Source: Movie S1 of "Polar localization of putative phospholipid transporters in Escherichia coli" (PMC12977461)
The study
The authors examine three Escherichia coli envelope proteins, YhdP, TamB and YdbH, proposed to carry phospholipids from the inner to the outer membrane, and ask what they bind and where they are in the cell.

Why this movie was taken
To follow the fusion protein in live, otherwise wild-type MG1655 cells growing on an LB agarose pad. sfGFP is fused to the protein's N-terminus and expressed at low level from a plasmid. Left panel: sfGFP fluorescence (green), which reports the fusion protein. Right panel: what appears to be the matching transmitted-light view of the same field. Olympus FV3000 confocal, 100x; one image every 2 min, corrected for bleaching. No clock or scale bar is visible in the frames supplied.

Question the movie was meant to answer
Where in the cells is the fluorescent signal, and how does its distribution change, if at all, as cells grow and divide?

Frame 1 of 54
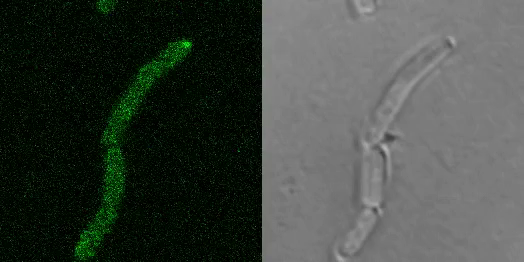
Each E. coli cell is enclosed by an inner membrane, a thin peptidoglycan wall in the periplasm, and an outer membrane that must receive phospholipids made at the inner membrane as the cell elongates. YhdP, TamB and YdbH are AsmA-like proteins: from other work, an N-terminal helix anchors each in the inner membrane, and a long hydrophobic groove reaches across the periplasm, probably as a bridge along which phospholipids diffuse (PMC13507460). An N-terminal sfGFP should therefore sit on the cytoplasmic side and mark the inner-membrane end. The movie asks whether these bridges are spread over the envelope or gather at poles or division sites, where the envelope is being remodelled. Which fusion this is remains uncertain.

At the start, a long, curved cell lies end to end with shorter cells, probably recent siblings; transmitted light shows boundaries between them, but not whether the last septa have fully separated. The fusion is spread along every cell at low level, with a brighter spot at the free pole of the long cell and no clear band at midcell or at the junctions. Signal fills the cell width without a resolved rim, so at this noise level the frame cannot separate membrane from cytoplasmic protein. One frame also cannot show whether the polar spot is stable.

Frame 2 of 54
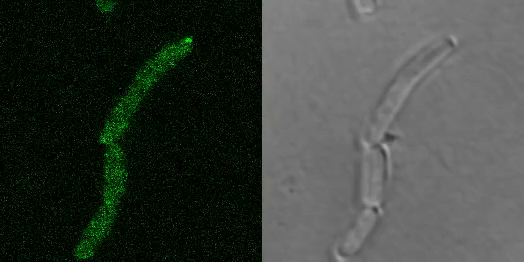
The fusion is still concentrated at the long cell's free pole two minutes later, now as a more compact spot, so the first-frame spot was not just a single-scan fluctuation. Many inner-membrane proteins can diffuse over micrometres in this time, so a persistent spot suggests that some molecules are held there or keep being recaptured. Retention in the polar envelope is one possibility. A misfolded aggregate pushed to the pole by the nucleoid is another, since the fusion comes from a plasmid. The tip is also refractile in transmitted light, so a tilted or optically distinct pole could contribute.

Elsewhere the fusion remains spread along the cells, with no convincing band at midcell. The long cell's other end, at the junction with its neighbour, looks slightly brighter, but this is close to the noise and needs to recur. Any elongation is too small to judge, and no new constriction is visible.

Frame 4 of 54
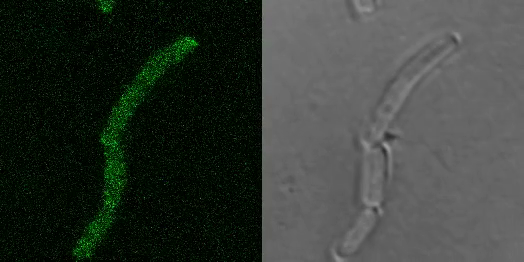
The long cell loses its compact polar focus over these four minutes: the fusion is still concentrated at the free pole after two minutes, then becomes a weaker, broader enrichment across the tip. If molecules are leaving the spot, they were held there only loosely and are mixing back into the rest of the pool. That would count against a stable inclusion body, which usually lasts longer. However, the refractile tip also becomes less bright in transmitted light and shifts slightly outward, so the pole may instead have settled flatter or left the best focal plane. The loss of the focus therefore cannot be taken as proof of redistribution.

The slight brightness at the long cell's other end recurs beside the junction, but it is weak and could come from the two offset poles overlapping. The fusion otherwise remains spread along the cells, with no midcell band. The small outward shift of the tip fits elongation but is too close to a change in tilt to give a rate, and no new constriction appears.

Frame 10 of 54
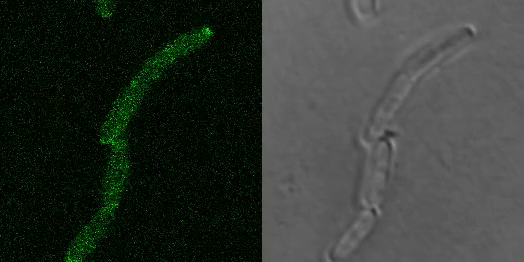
The long cell is elongating: over 12 minutes its free pole moves outward, lengthening the end-to-end span by roughly one-seventh, while the shorter cells also extend. Side-wall growth probably drives this, adding inner membrane, peptidoglycan and outer membrane together. Near the long cell's middle, a faint boundary now shows in transmitted light, and the fluorescent profile narrows there in the later part of the interval. This fits early division, but the narrowing is less clear at the end, so a septum is not established.

The fusion's polar focus returns about four minutes in, stays bright for several frames, then weakens again. The earlier fading therefore no longer suggests lasting dispersal, and an aggregate moving in and out of focus remains possible, as does reversible recruitment to the pole. A faint spot shows at the junction between the two shorter cells, clearest in one frame and near noise in the others, and another appears briefly at the long cell's end beside its neighbour. These poles were formed before filming, so their ages are unknown. The possible division site has no sustained band, and most of the fusion remains spread along the cells.

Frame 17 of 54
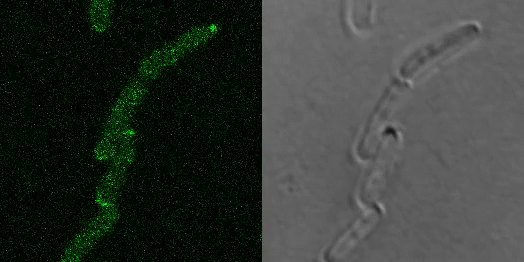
The long cell is dividing. The faint mid-length boundary seen earlier has become a cleft with two rounded poles, clearest in the last few minutes, and the fusion's outline pinches and bends there, so it was a division site. From other work, FtsZ-guided septal wall synthesis and Tol-Pal draw the envelope inward here. Whether the cytoplasms have fully separated is not resolved. The fusion forms no sustained band at this closing site, unlike the division protein DedD, whose sfGFP fusion lights up clefts at several times the cell-body level in its own movie.

Instead, the fusion persists at the free pole and along the junction between the two shorter cells. From four to five frames in, it also appears at the neighbour's pole, as that pole and the elongating lower daughter slide past each other, and it shows intermittently at the lower daughter's far pole. Poles of several separate cells are therefore enriched. That does not choose a cause: affinity for polar membrane, perhaps its curvature or cardiolipin, is a guess, and self-associating proteins pushed aside by the nucleoid also settle at one or both poles (PMC4123723). Most of the fusion stays dispersed.

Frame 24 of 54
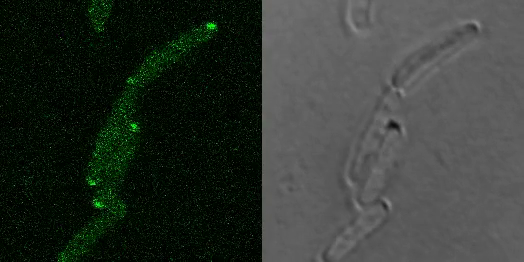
The fusion is becoming more concentrated at the poles: over these 14 minutes, foci sharpen at the free pole and at both ends of the middle cell, and one strengthens late at the lower daughter's far pole. Cell bodies dim slightly meanwhile, and a uniform bleaching correction would not by itself make poles gain over bodies. Several poles gaining together shows continued capture from the diffuse or newly made pool. Something in polar envelope could do this, but so could nucleoid-excluded aggregates that keep growing in each cell.

I earlier placed one enrichment along the junction between the shorter cells; as their poles slip sideways, it stays with the middle cell, while the facing pole has no comparable spot. Pole-to-pole contact alone therefore does not explain it. If those two poles came from one septum they are the same age, so age alone would not explain it either.

The lower daughter lengthens by roughly a quarter and slides beside the middle cell, as side-wall growth pushes the confined chain. A small spot appears at the division cleft only at the end, perhaps early accumulation at a new pole; it needs to recur.

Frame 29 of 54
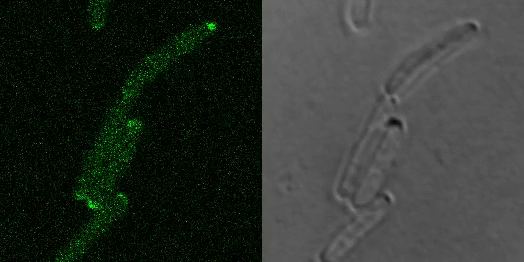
The fusion's polar clusters are changing shape, probably by spreading within the pole membrane. At the middle cell's lower pole, the compact focus widens within two minutes into a short arc along the pole's outline, and stays elongated through most of the interval. The same cell's upper focus later broadens into a dimmer cap. Such shapes fit several membrane-held molecules or clusters better than one compact aggregate, though tilt could blur a spot.

The free pole dims, then sharpens again, so its strength still fluctuates without lasting loss. The lower daughter's far-pole focus weakens but travels with the pole as the cell grows, as expected for local retention. The adjoining cell's facing pole, earlier without a comparable spot, shows faint signal in two frames; this remains tentative.

The upper daughter lengthens by about a tenth, its inner end pushing toward its sister. The spot at their cleft does not persist, weakening my suggestion of early new-pole accumulation. No division band forms.

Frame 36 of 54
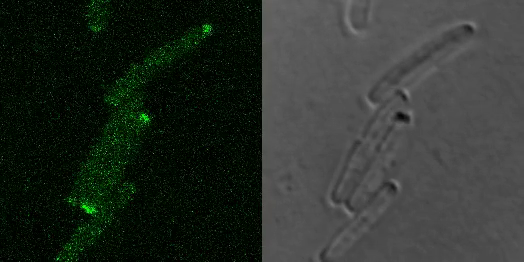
The sisters now behave as separate cells. Their new poles stay nearly end to end for the first eight minutes or so, then slip past each other, leaving two rounded, overlapping ends. That sliding implies the shared wall has been cut, in E. coli by amidases that split septal peptidoglycan, while continued elongation in the crowded chain probably supplies the push.

Neither new pole gains a focus. The lower daughter's new pole is refractile yet only weakly fluorescent, so a refractile tip alone does not produce a spot. The fusion instead builds up at the middle cell's poles, where both clusters roughly double in total signal: the lower becomes a persistent short bar, and the upper, a dim cap earlier, sharpens again. Slow accumulation with pole age would explain why new poles are empty, but not the whole pattern. The lower daughter's far pole also predates the movie and has only a weak, unsteady spot, and the adjoining cell's facing pole has almost none. Growth of clusters that some poles inherited, whether specific assemblies or aggregates, fits that unevenness better.

A faint line crosses the lower daughter near midcell at the end, possibly its next division site, without a band of fusion. It needs to recur.

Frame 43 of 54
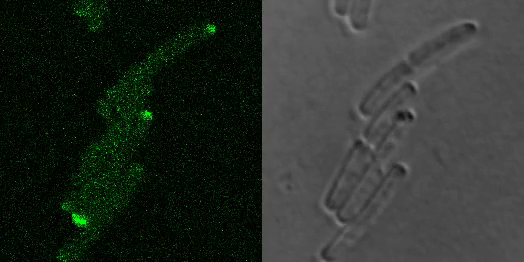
Both sisters are completing another division, about 50 minutes after the cleft between them became clear (assuming 2-minute frames). The faint line across the lower daughter was a real division site: it becomes a strong boundary with offset ends, and its halves begin to slip out of line. The upper daughter follows within minutes, as a mid-length notch sharpens into a cleft over the last few frames. A similar boundary may be forming in the middle cell, but overlapping neighbours make this uncertain.

The fusion forms no sustained band at either clear division site, which stays near or below the cell-body level, so septal envelope synthesis does not visibly recruit it, although a few molecules would be lost in the noise. The middle cell's lower cluster keeps growing, by about half in these 14 minutes, while its upper one grows little. Capture or addition therefore continues at one pole more than the other in the same cell. Faint spots at the lower daughter's far pole and the adjoining cell's facing pole come and go. The sisters' first new poles still lack lasting foci after nearly a cycle, apart from a one-frame brightening on the upper daughter, so any build-up with age is slow, and growth of inherited clusters remains equally plausible.

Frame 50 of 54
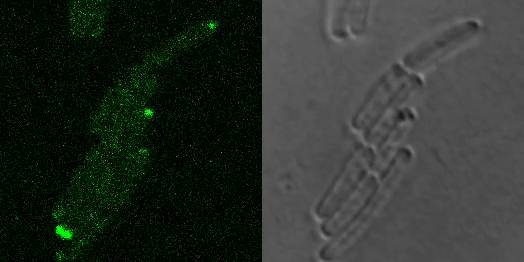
The middle cell has divided too, so the tentative boundary seen earlier was a real division site: it sharpens until the lower half shows its own rounded inner pole, slightly offset from the other half. Each half keeps one bright focus at the pole it already had, and neither new pole has one. The distance between the foci grows by about one-sixth in 14 minutes, so the clusters are carried apart with the poles as the side walls between them elongate and the halves slip.

The lower cluster still changes between a compact patch and a short bar, but it also keeps gaining fusion, by at least a tenth to a quarter; its centre now saturates the display, so the true gain is larger. The upper cluster stays level. A loose or membrane-spread assembly could grow and reshape like this, and so could an aggregate that tumbles while adding protein. The faint spot at the adjoining cell's facing pole now recurs in several frames, and another appears at what looks like that cell's far end, which strengthens the case for weak polar enrichment there.

The upper daughter's cleft also opens, with its halves offset. No division site gains a sustained band of fusion, and the cell bodies keep their diffuse pool. Inheritance by existing poles is now the clearest pattern, but it does not distinguish specific polar retention from aggregation.

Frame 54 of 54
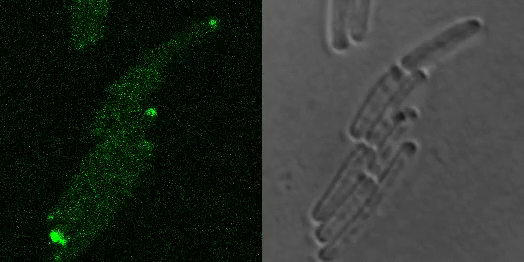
The cells keep elongating, and the fusion stays where it was. The middle cell's two pre-existing foci move about 6% further apart in eight minutes, as side-wall growth and slipping carry its halves apart. The adjoining cell lengthens similarly, driving its facing pole outward. The lower cluster remains a large, changing patch and the upper focus a small, steady one, again allowing either membrane-spread molecules or an aggregate. The free-pole focus fluctuates but persists. The lower daughter's far-pole spot returns in the last two frames, and the adjoining cell's facing-pole spot dips to noise before returning faintly.

Across the movie, the fusion forms a diffuse cell-body pool with uneven, long-lived clusters at some poles that predate filming, and no sustained band at any resolved division site. That argues against DedD, whose own movie shows strong bands. In the files labelled TamB and YdbH, broad caps occupy both outer poles and signal also gathers at the closing midcell and stays on the new poles, which is not seen here; with so few cells, this still cannot identify the protein. A sparse, dispersed pool could still serve as lipid bridges. Whether the polar clusters are functional, or aggregates of plasmid-expressed fusion, remains unresolved.

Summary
The *E. coli* cells elongate by adding inner membrane, wall and outer membrane along their sides. From other work, AsmA-like proteins probably supply the outer membrane with phospholipids by bridging the periplasm (PMC13507460). At 0 min the fusion is spread through every cell body, with one focus at the long cell's free pole. That focus fades by about 6 min, returns by about 10 min and persists.

The long cell shows a possible boundary at about 18 min and a clear cleft by 32 min. The middle cell's poles gain foci from about 20 to 26 min; by 46 min these and the free-pole focus have sharpened, with weaker ones elsewhere. The sisters slip past each other at about 66 min and divide again by about 84 min. The middle cell divides by about 98 min, each half keeping one focus at its pre-existing pole. The middle cell's lower focus grows throughout, at least fourfold from 46 to 106 min, to become the brightest; its upper focus doubles and then levels off after about 80 min. Meanwhile the diffuse signal per area falls by about half as the area of cells doubles. No division site shows a sustained band. Times assume 2-min frames.

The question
This movie answers the question partly. The fusion is dispersed along the cell bodies throughout, and part of it gathers into uneven foci at some poles that existed before filming (frames 24, 43 and 54, against frames 1 and 10). Those foci persist and travel with their poles; most fluctuate and one grows steadily. Division sites gain no sustained band (frames 17, 43 and 50), whereas the DedD movie shows bands at about four to six times the body level; a cleft spot at frame 24 does not last, and weak or brief recruitment would be missed.

The movie does not resolve a membrane rim, although the DedD movie does, so free or cytoplasmic sfGFP cannot be excluded. It cannot show whether the fusion is functional, or separate specific polar retention from aggregation. Few cells are followed, and the fusion's identity is uncertain. The lack of a division band argues against DedD. The file labelled TamB has 42 frames, which fits the 80 min stated for YhdP, while this file fits the 110 min stated for TamB, so the two files or their legends may have been exchanged. The TamB- and YdbH-labelled movies both show caps at both outer poles and signal at the closing midcell, unlike this one.

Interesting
1. The middle cell's two foci go to different daughters, while their new poles remain without foci. Pole age does not explain everything: the adjoining cell's facing pole and the lower daughter's far pole also predate the movie, may share septa with the middle cell's bright poles, yet stay faint. Inherited clusters that keep growing would fit, and aggregates are known to collect at old poles (PMC3636022). I am fairly confident of the pattern here, but not of its cause. Tracking many lineages, with an aggregate marker such as IbpA and a chromosomal fusion, would test this.

2. The lower focus changes between a spot and a bar as it grows. Molecules may spread within the pole membrane, or an aggregate may turn while adding protein. Confidence is low for the cause. Photobleaching half the focus and super-resolution imaging with a membrane dye would help; a cardiolipin-deficient strain would test lipid affinity.

3. Cell bodies dim while some foci strengthen. Growth may dilute the dispersed fusion while poles capture it, or expression may fall. The signal summed over the field stays almost constant, which fits dilution but could also be imposed by the bleaching correction. Confidence is moderate for the relative change. Uncorrected signal per cell, beside free sfGFP, and photoconversion of the dispersed pool would distinguish these.

